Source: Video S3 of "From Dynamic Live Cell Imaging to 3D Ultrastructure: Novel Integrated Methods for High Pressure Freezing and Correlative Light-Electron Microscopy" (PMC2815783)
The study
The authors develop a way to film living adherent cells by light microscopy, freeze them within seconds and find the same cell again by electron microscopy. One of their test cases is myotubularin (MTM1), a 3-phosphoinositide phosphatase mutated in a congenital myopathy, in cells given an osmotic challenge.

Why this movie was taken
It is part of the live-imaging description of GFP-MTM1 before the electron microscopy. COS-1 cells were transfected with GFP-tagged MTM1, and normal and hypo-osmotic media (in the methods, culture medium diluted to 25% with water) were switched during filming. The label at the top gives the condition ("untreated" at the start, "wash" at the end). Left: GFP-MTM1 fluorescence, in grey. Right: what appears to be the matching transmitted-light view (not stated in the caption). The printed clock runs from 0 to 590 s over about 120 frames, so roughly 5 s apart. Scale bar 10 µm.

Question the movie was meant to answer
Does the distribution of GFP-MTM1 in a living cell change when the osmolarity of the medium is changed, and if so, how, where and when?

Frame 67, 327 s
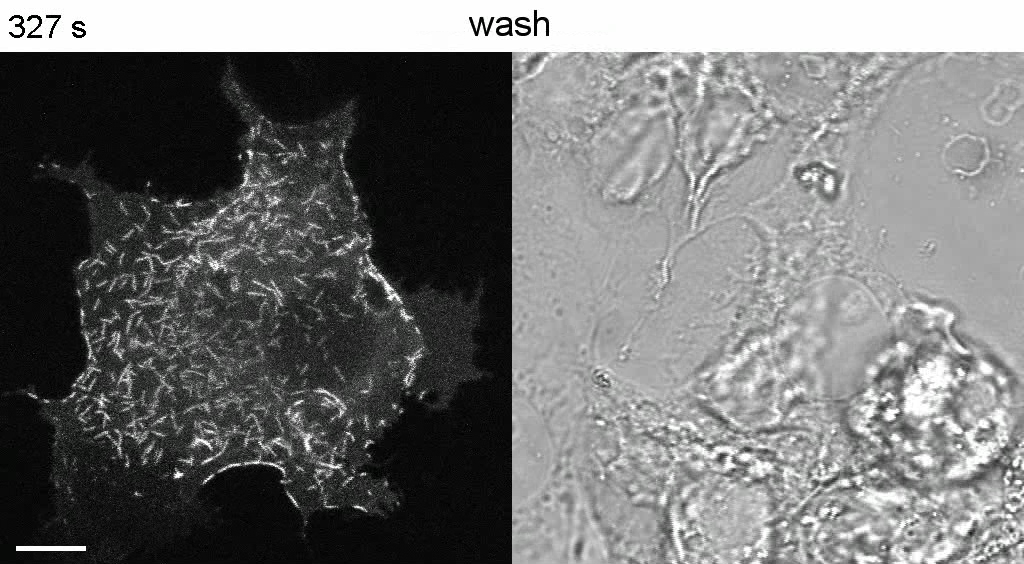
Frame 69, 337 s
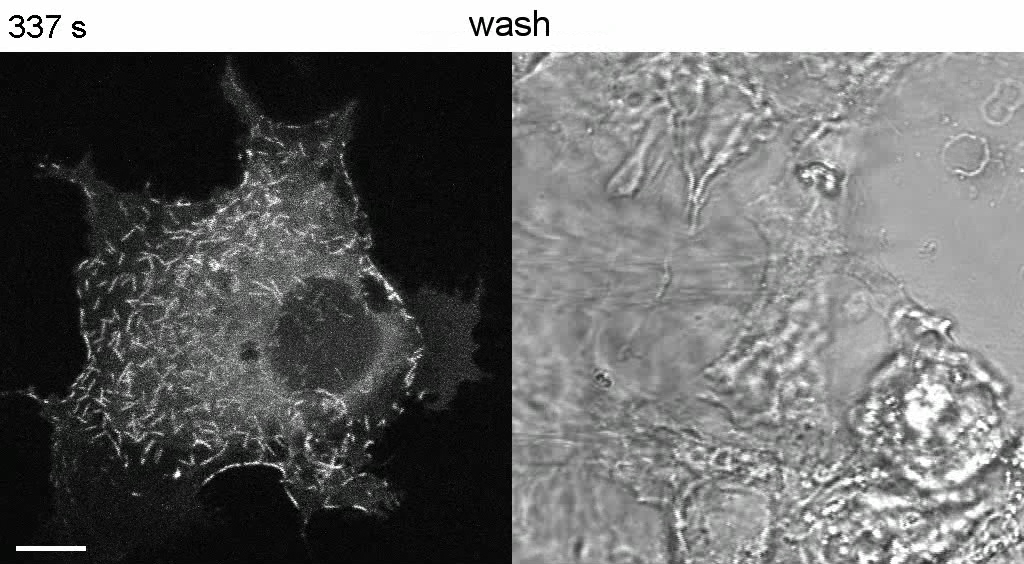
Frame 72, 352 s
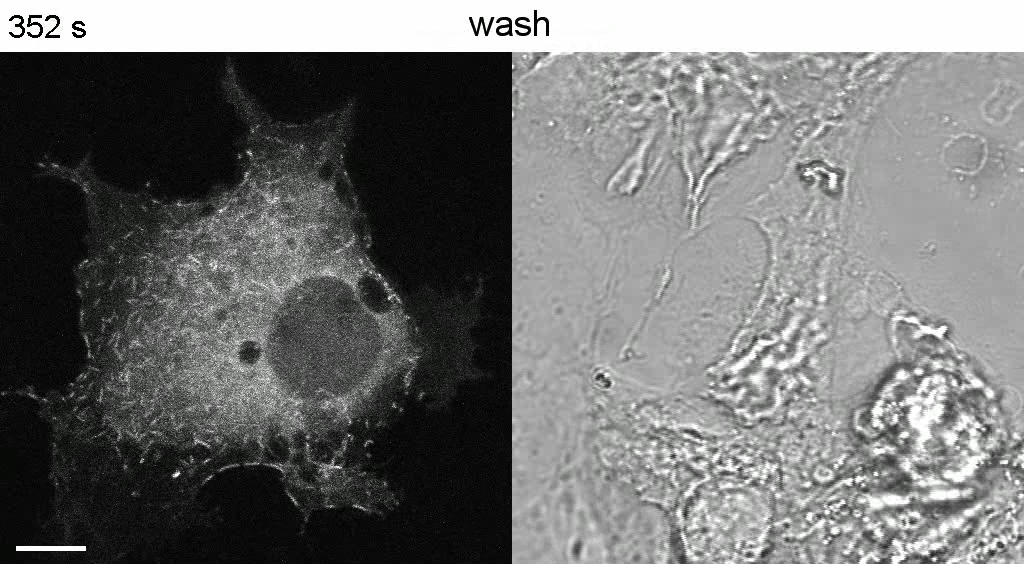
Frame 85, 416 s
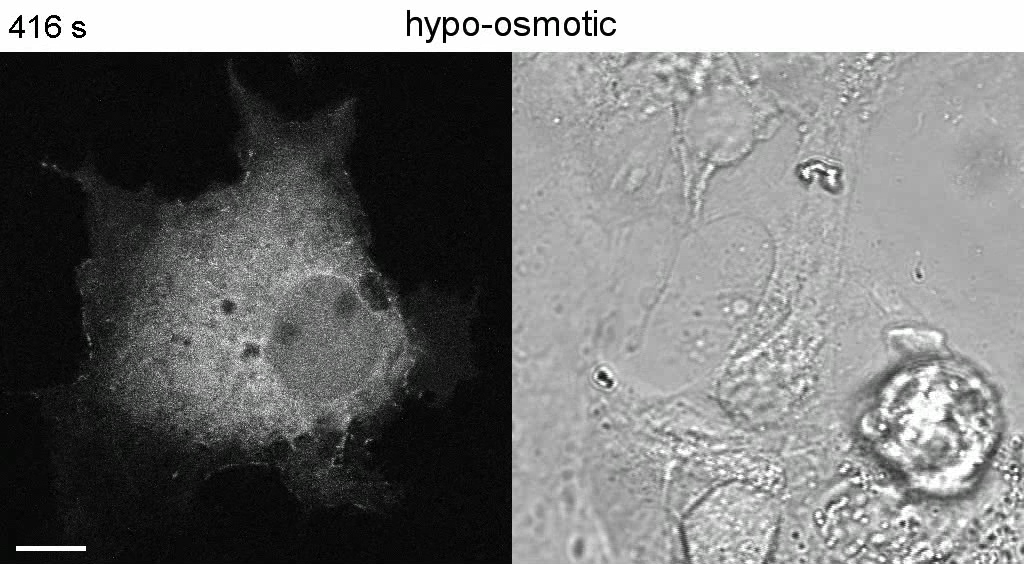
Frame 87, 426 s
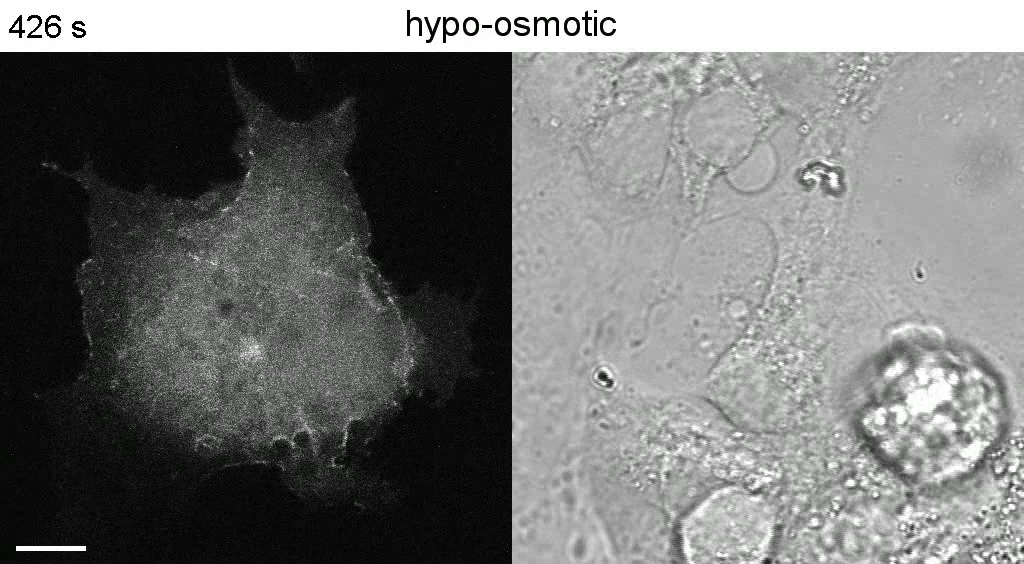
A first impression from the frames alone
The nucleus changes abruptly from excluding GFP-MTM1 to holding it, once, during the second shrinkage. Seen: the nucleus excludes the signal at rest and throughout the first recovery. It is about half as bright as the cytosol by 337 s, climbs to a plateau near four-fifths by about 397 s, and stays filled to 590 s. Filling is spatially uniform and the border stays sharp. Two pockets open on opposite sides of the nucleus in the same seconds, one pressed against its edge. The nuclear section is also wider than in the first recovery and does not return. Known: a roughly 97 kDa fusion should pass nuclear pores poorly, and ruptured envelopes can reseal. Inference: cumulative swelling and shrinkage, perhaps with indentation by a neighbouring pocket, transiently breached the envelope or widened pore permeability. The exact start is hidden, because during late swelling the nucleus cannot be told from the dim cytosol. A cleaved GFP fragment or altered active transport remain alternatives.

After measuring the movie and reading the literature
A nucleus lets in, then traps, cytosolic protein
In the one cell that was swollen and shrunk three times, the nucleus kept a large cytosolic protein out during the first shrinkage, filled with it in about a minute during the second, and still held most of it through the third swelling, so its barrier seems to have opened and then largely closed.

What is missing comes first. This is one cell, with one clear influx in three shrinkages, no envelope marker and no tracer. No other movie of the paper contains a wash, so frequency and mechanism are untested.

What is seen is firm. GFP-MTM1 is a large cytosolic fusion protein, and at rest and through the first recovery the nucleus shows about a fifth of the cytosolic signal. When normal medium returns for the second time, needles dissolve, protein returns to the cytosol, and the nucleus brightens threefold in about 70 s, to 0.74 of cytosol. This is not just cytosol above or below it: two nucleolus-like bodies appear as dark spots in the filled nucleus, where nothing was visible before.

The third swelling gives a test that the first reader did not use. The cytosol drains into needles again, and a freely leaking nucleus should have drained with it, to about 34-36 grey levels. It stayed near 67, about 1.5 times cytosol. From frame 90 the exchange rate is about 0.004 per second, against 0.056 during filling. A barrier that opened and largely closed is the natural reading.

Some measurements pull the other way. At the very start of the third swelling the nucleus lost signal at an apparent rate near the filling rate; dilution by swelling could cause this, but I cannot separate the two. In the third recovery the nuclear signal rose again and my model failed, so a further opening is possible and 'once' is not proven. In Video S4 nuclear signal rose somewhat during a first swelling, so some haze enters the measure. The closing time depends on the assumed partition.

Rupture of the envelope with resealing is the leading mechanism, because the influx is sudden and the nuclear section widens by roughly a fifth. Widening of many pores remains a serious rival; published pore dilation after osmotic stress lasts about half an hour and is reported to favour importin transport. The opening could date from late swelling, when dim cytosol would hide it. The pocket pressing on the nucleus is only coincident.

The paper uses the cell to show that needles are reversible. Fig. 2B ends at 310 s, 17 s before filling begins, and no passage found mentions it. Transient nuclear rupture is well known, and sustained hypo-osmotic stress has been reported to reduce rupture. What remains new is the osmotic-cycling setting and the retention test, in one cell. Next: repeat the three cycles with a rupture marker and large tracer, counting cells per cycle.

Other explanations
1. Collective reversible opening of nuclear pores by osmotic strain or ionic/calcium shock: 28%. For: uniform, reversible; hypo-osmotic stress is reported to dilate pores. Against: that dilation lasts about 30 min and is reported to favour importin transport rather than passive entry; barrier here largely back within minutes. The pixels alone do not separate it from rupture.
2. Regulated import or unmasked signal: 6%. Against: diffusion-like kinetics, never above cytosol in normal medium; the inversion in the third swelling comes from cytosol depletion. Not tested with inhibitors.
3. Free GFP or fragment: 4%. Against: excluded first, retained later. Untested by blot.
4. Focus or overlap artefact: 3%. Against: negative nucleoli and a nucleus brighter than cytosol. A minor haze contribution to N is likely (S4).
5. Early cell death with general permeabilisation: 4%. Against: needles form and dissolve again in cycle 3; GFP is largely kept. Whole-cell signal 41 to 32 over the movie fits bleaching or slight loss.
Display scaling, saturation (0.15% of pixels) and bleaching do not explain a threefold rise in N when C is no higher than in cycle 1.

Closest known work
Nearest: PMC4962089 (Robijns 2016, opened, passages): repeated spontaneous nuclear ruptures in lamin A/C-deficient cells, with transient mixing of nuclear and cytoplasmic reporter. Same: transient barrier loss in living cells. Differs: not osmotic, lamin-deficient, and half-times of 13 or 67 min measure reporter recovery, not closing.
PMC8928808 (Pfeifer 2022, opened): rupture favoured by curvature and strain rate; sustained hypo-osmotic stress lowered rupture in migrating cells. This speaks against swelling alone as cause; no cycling.
PMC13735543 (opened): osmotic stress dilates pores for about 30 min; closest for the pore rival.
PMC13618999 (review, opened): keyword search for osmotic terms gave only a NET reference.
PMC7750460 (opened): hypotonic membrane rupture, nucleus not mentioned.
PMC8657813 and PMC8467775: search openings only (23).
Left as new: only the setting (swell-shrink cycling) and the retention test by cytosol depletion, in one cell.

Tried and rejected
- Point of entry: no consistent side; 5 s frames are too slow to show one.
- Dating the breach within the second swelling: excluded before about frame 53 with the ring cytosol, undetectable afterwards; with the other cytosol region the margin is similar (35-36 predicted against 28.7).
- Exchange rate in the third shrinkage: fit fails (rms 9), no claim made.
- Sharp closing time: abandoned, it depends on the assumed p, and early third-swelling loss is fast.
- Overlap, bleaching, saturation and splice as full explanations.
- Other movies as replicates: none has a wash.
- Transmitted light: no nuclear bleb or hole resolved.

